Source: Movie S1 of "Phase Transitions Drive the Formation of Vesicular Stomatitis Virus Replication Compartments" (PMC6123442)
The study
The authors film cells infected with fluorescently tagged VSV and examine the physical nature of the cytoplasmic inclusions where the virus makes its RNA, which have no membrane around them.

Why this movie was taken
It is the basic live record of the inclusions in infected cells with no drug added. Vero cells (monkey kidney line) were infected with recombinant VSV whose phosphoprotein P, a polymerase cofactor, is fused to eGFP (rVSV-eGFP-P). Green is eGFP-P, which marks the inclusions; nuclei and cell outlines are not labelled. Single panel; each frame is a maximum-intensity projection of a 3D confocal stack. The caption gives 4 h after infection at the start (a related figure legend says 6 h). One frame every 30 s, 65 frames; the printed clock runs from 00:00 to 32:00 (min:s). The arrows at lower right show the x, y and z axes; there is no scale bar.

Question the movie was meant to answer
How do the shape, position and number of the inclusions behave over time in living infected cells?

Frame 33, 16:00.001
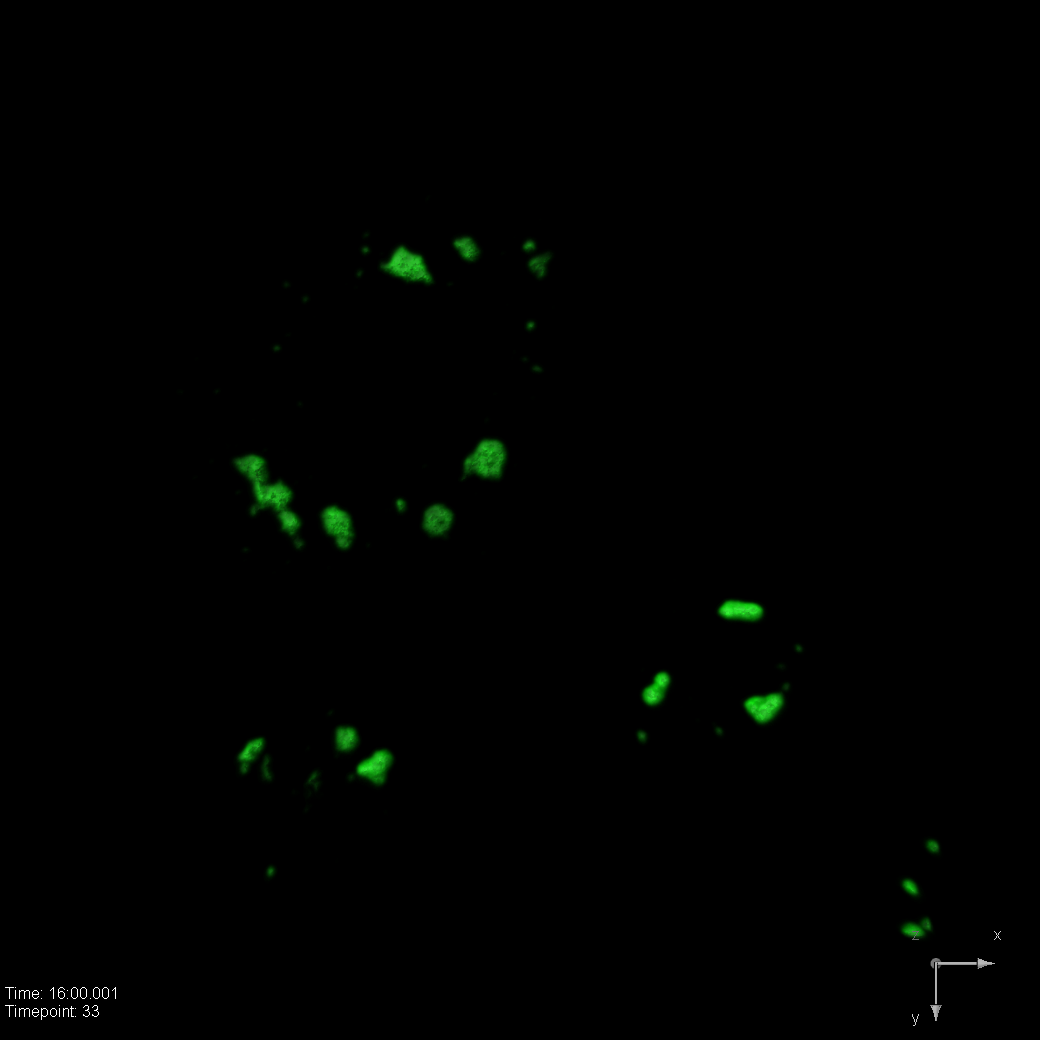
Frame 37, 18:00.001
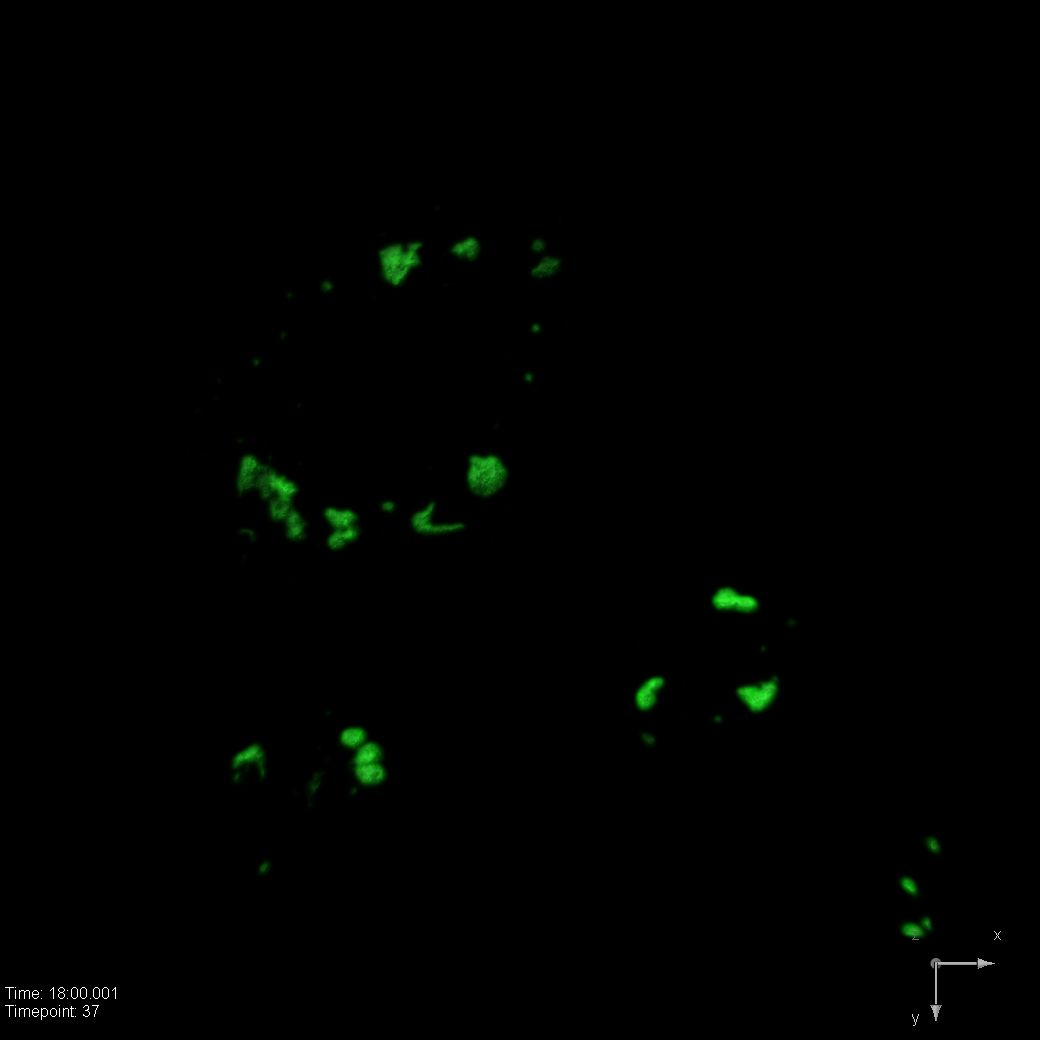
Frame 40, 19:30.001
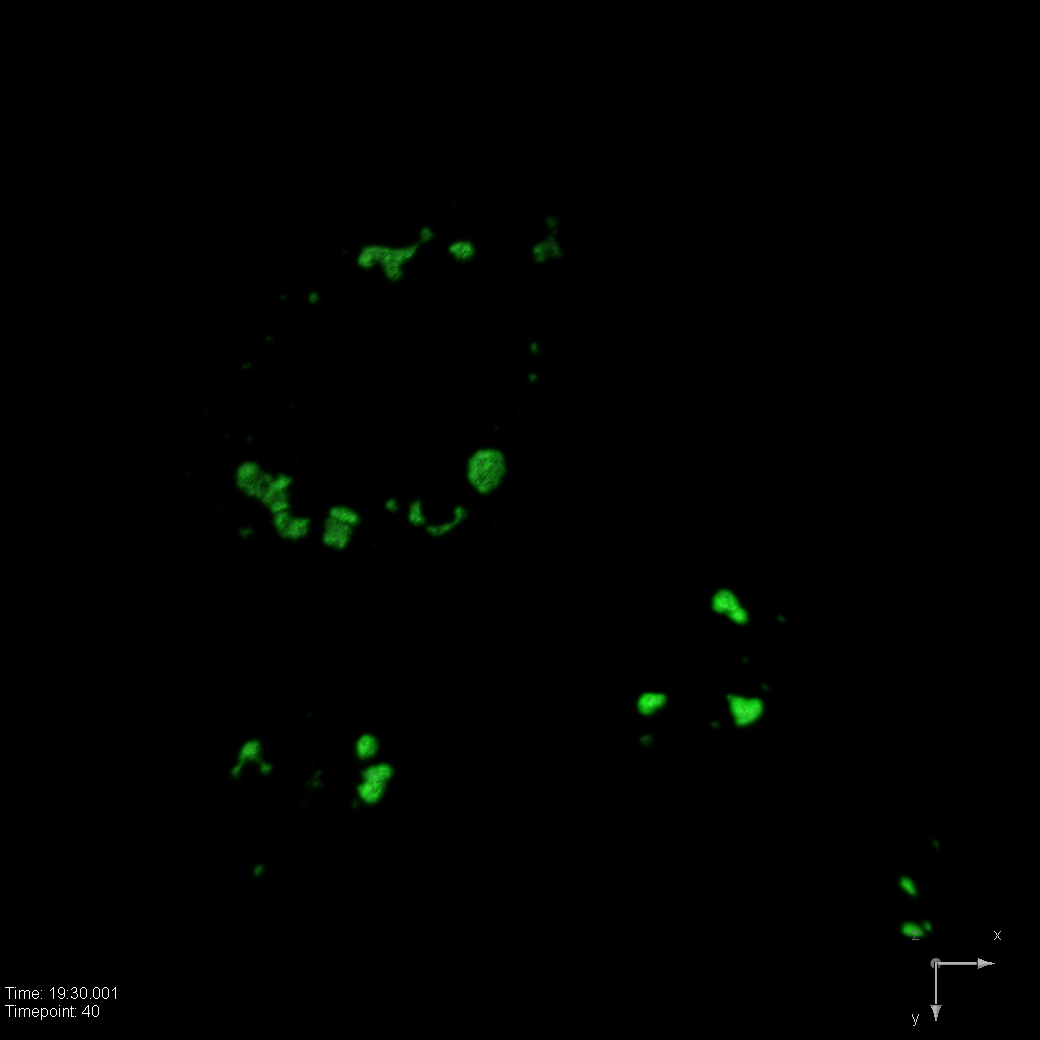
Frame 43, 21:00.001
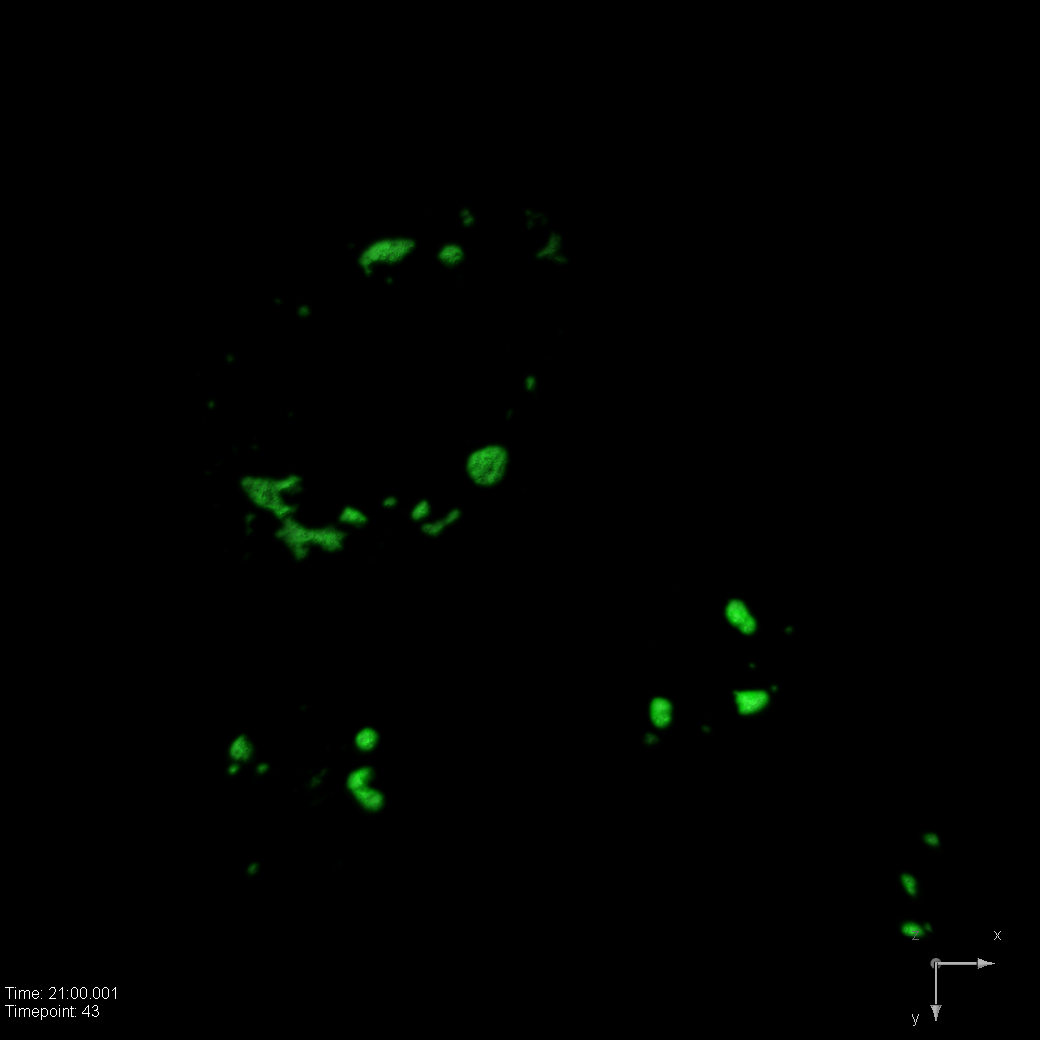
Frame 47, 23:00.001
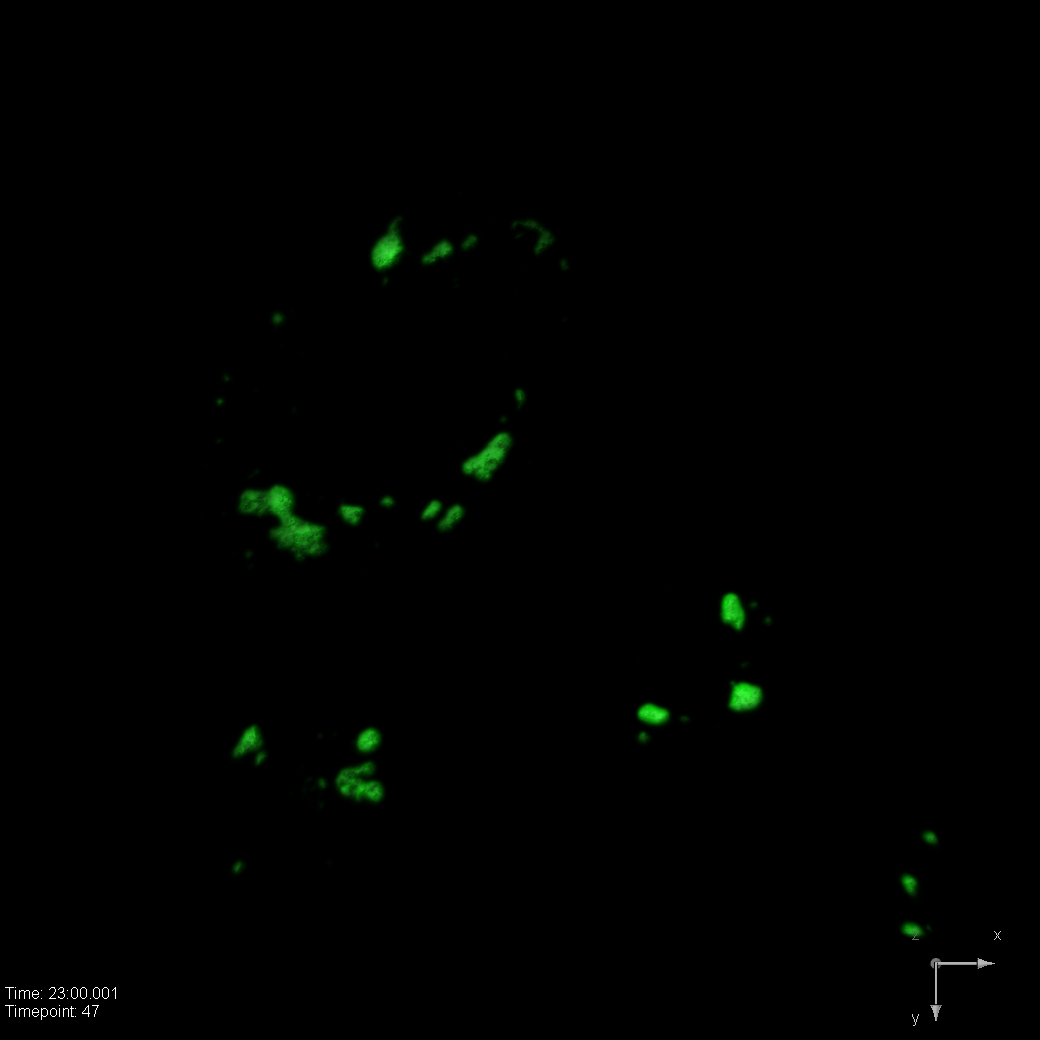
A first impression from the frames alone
Fission by a cavity that opens sideways, rather than by simple pinching. Two inclusions follow a similar order: a round or oval body develops a dim interior or hole, the cavity opens to one side, the body becomes a hook, and the hook breaks. The dumbbell daughter is round with a dim centre at 16:00, one-sided at 17:00, a hook at 18:00 and broken by 19:00. The oval has a hole or notch by 17:00, is a hook by 20:00 and then splits. The pierced inclusion (hole to notch by 4:00) and the lower-left body (gap to hook near 31:00) show the early steps without breaking. An organelle or pocket of cytoplasm passing through an inclusion could therefore be a route to division distinct from end-to-end stretching.

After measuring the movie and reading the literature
Viral droplets split at thin necks, not holes
Virus-making droplets in these infected cells do sometimes have holes, but one of the two proposed hole-driven splits was really a drawn-out tail that snapped, and only 2 of 17 sizeable splits followed a nearby hole, no more than chance.

The decisive test, following holes through single z planes with organelle markers, cannot be run: only maximum projections exist. The test that can be run, whether holes predict splits, came out at chance.

The proposal was that some VSV inclusions divide when a cavity opens sideways, making a hook that breaks. Of the two named cases, one has a real cavity. The dumbbell's daughter has a 16% dip in a single frame, within the texture of its unholed round sister (19-24%). Its hook grows from a thin tail drawn out of one edge, whose arm then snaps. That is stretching and pinching.

The oval has a true hole, 50% deep at frame 35 and 42% at 36 on the opposite side. The hole is gone by 38-40, a hook appears at 41 and the body splits between 42 and 43. A waist remains where the hole met the edge, so this event stays open; two lobes overlapping in projection would look the same. Checking my own census turned up one further candidate at (346,755): dark slits at frames 13-17, then a split at 21-22 nearby. Its C shape came before the slits, not after.

The partial cases do not help: the pierced inclusion's arch thickens again, and in the lower-left body a hook closes into a hole at frames 49-51.

Across this movie, 2 of 17 sizeable splits had a nearby earlier hole, against 2.5 for random points on the same bodies, and 27 settings gave no p below 0.2. Starting from holes, 4 of 14 were followed by a split, against 3.9 expected. In contrast, 11 of 17 splits fell at sites already thinned, against 5.0 expected (p 0.002). A site about to part must be narrow, so this describes the splits and does not identify the force. With 17 events, a rare second route could be missed.

In nocodazole (Movie S2) two droplets held holes in 27 and 13 of 57 frames without dividing. The drug may also remove the needed force, so this shows only that a hole is not sufficient there.

The paper already reports elongation and fission from this movie, and Fig 1d shows an arch thinning and breaking. It does not mention holes; Fig 3 and Fig S2 add none. ER tubules are known to mark P-body division, so an organelle cutter is plausible biology, but untested here.

Seen: holes, tails, thin necks, splits. Untested: the force and what fills a hole. The cavity route is not supported as a pattern.

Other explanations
(1) A cavity, organelle or cytoplasm pocket cuts some droplets, as a minority route: about 0.12. For: oval, and weakly (346,755). Against: oval's hole absent at 38-40; C shape precedes the slit in the second; no excess of splits at holes in either direction; no marker.
(2) Two lobes or bodies overlapping in z, in the oval: about 0.3 for that one event, compatible with the main explanation. For: bright cap over dimmer body with a seam, 38-40; projection of 0.37 µm slices. Against: one continuous hook at 30-31.
(3) Texture noise: accepted for the daughter's dim centre; rejected for the oval (0.50) and pierced inclusion (0.97).
(4) Internal sub-compartment or trapped granule: possible for the S2 ring droplets, untested.
(5) Nocodazole removes the force that would turn a hole into a split: S2 then cannot refute the claim for untreated cells; it only shows that a hole alone is not enough there.

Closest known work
PMC6123442 (source, opened): same inclusions, fission after elongation and an arch that breaks (Fig 1d); holes not mentioned.
PMC10088059 (opened, passages): ER tubules mark where P-bodies and stress granules divide; same idea of an organelle setting a division site, different condensate, and no internal cavity in the passages read.
PMC5498545 (opened, passages): rabies Negri bodies are liquid and can hold stress granules inside; precedent for dark interiors, no link to splitting in the passages read.
PMC8230417 (opened, passages): review; RSV inclusions hold sub-compartments excluding N, P and L, filovirus inclusions undergo fission; no cavity route in the passages read.
PMC9767369, PMC9934448: search results only, not opened.
Left as new: only an undescribed detail, that VSV inclusions show transient holes in untreated cells and longer-lasting ones in nocodazole.

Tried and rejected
Hole-before-split census, 27 settings, both pieces at least 200 px: observed 0-7 of 17, never above chance (p 0.22-1.00). Looser pass, 32 splits with small fragments: 3 of 32 with a prior hole against 14% for random points; holes before merges 2 of 26, after merges 3 of 26. Forward test from holes: at chance. Those passes count only enclosed holes, not open notches. S2 holes: 42 of 326 inclusion-frames against 36 of 684 in the main movie; not independent frames, one cell set each, so not a drug effect. The third S2 droplet passed depth 0.2 in only 1 frame. S2's 8 scored splits fall at two places, near (140,674) and (325,615), away from the holed droplets, and look like touching pairs flickering apart (inference). First S2 crops were misplaced and were redone; S2 frame 51 is blank; the bright contracting S2 cell was excluded. S5: display saturation makes false interiors.

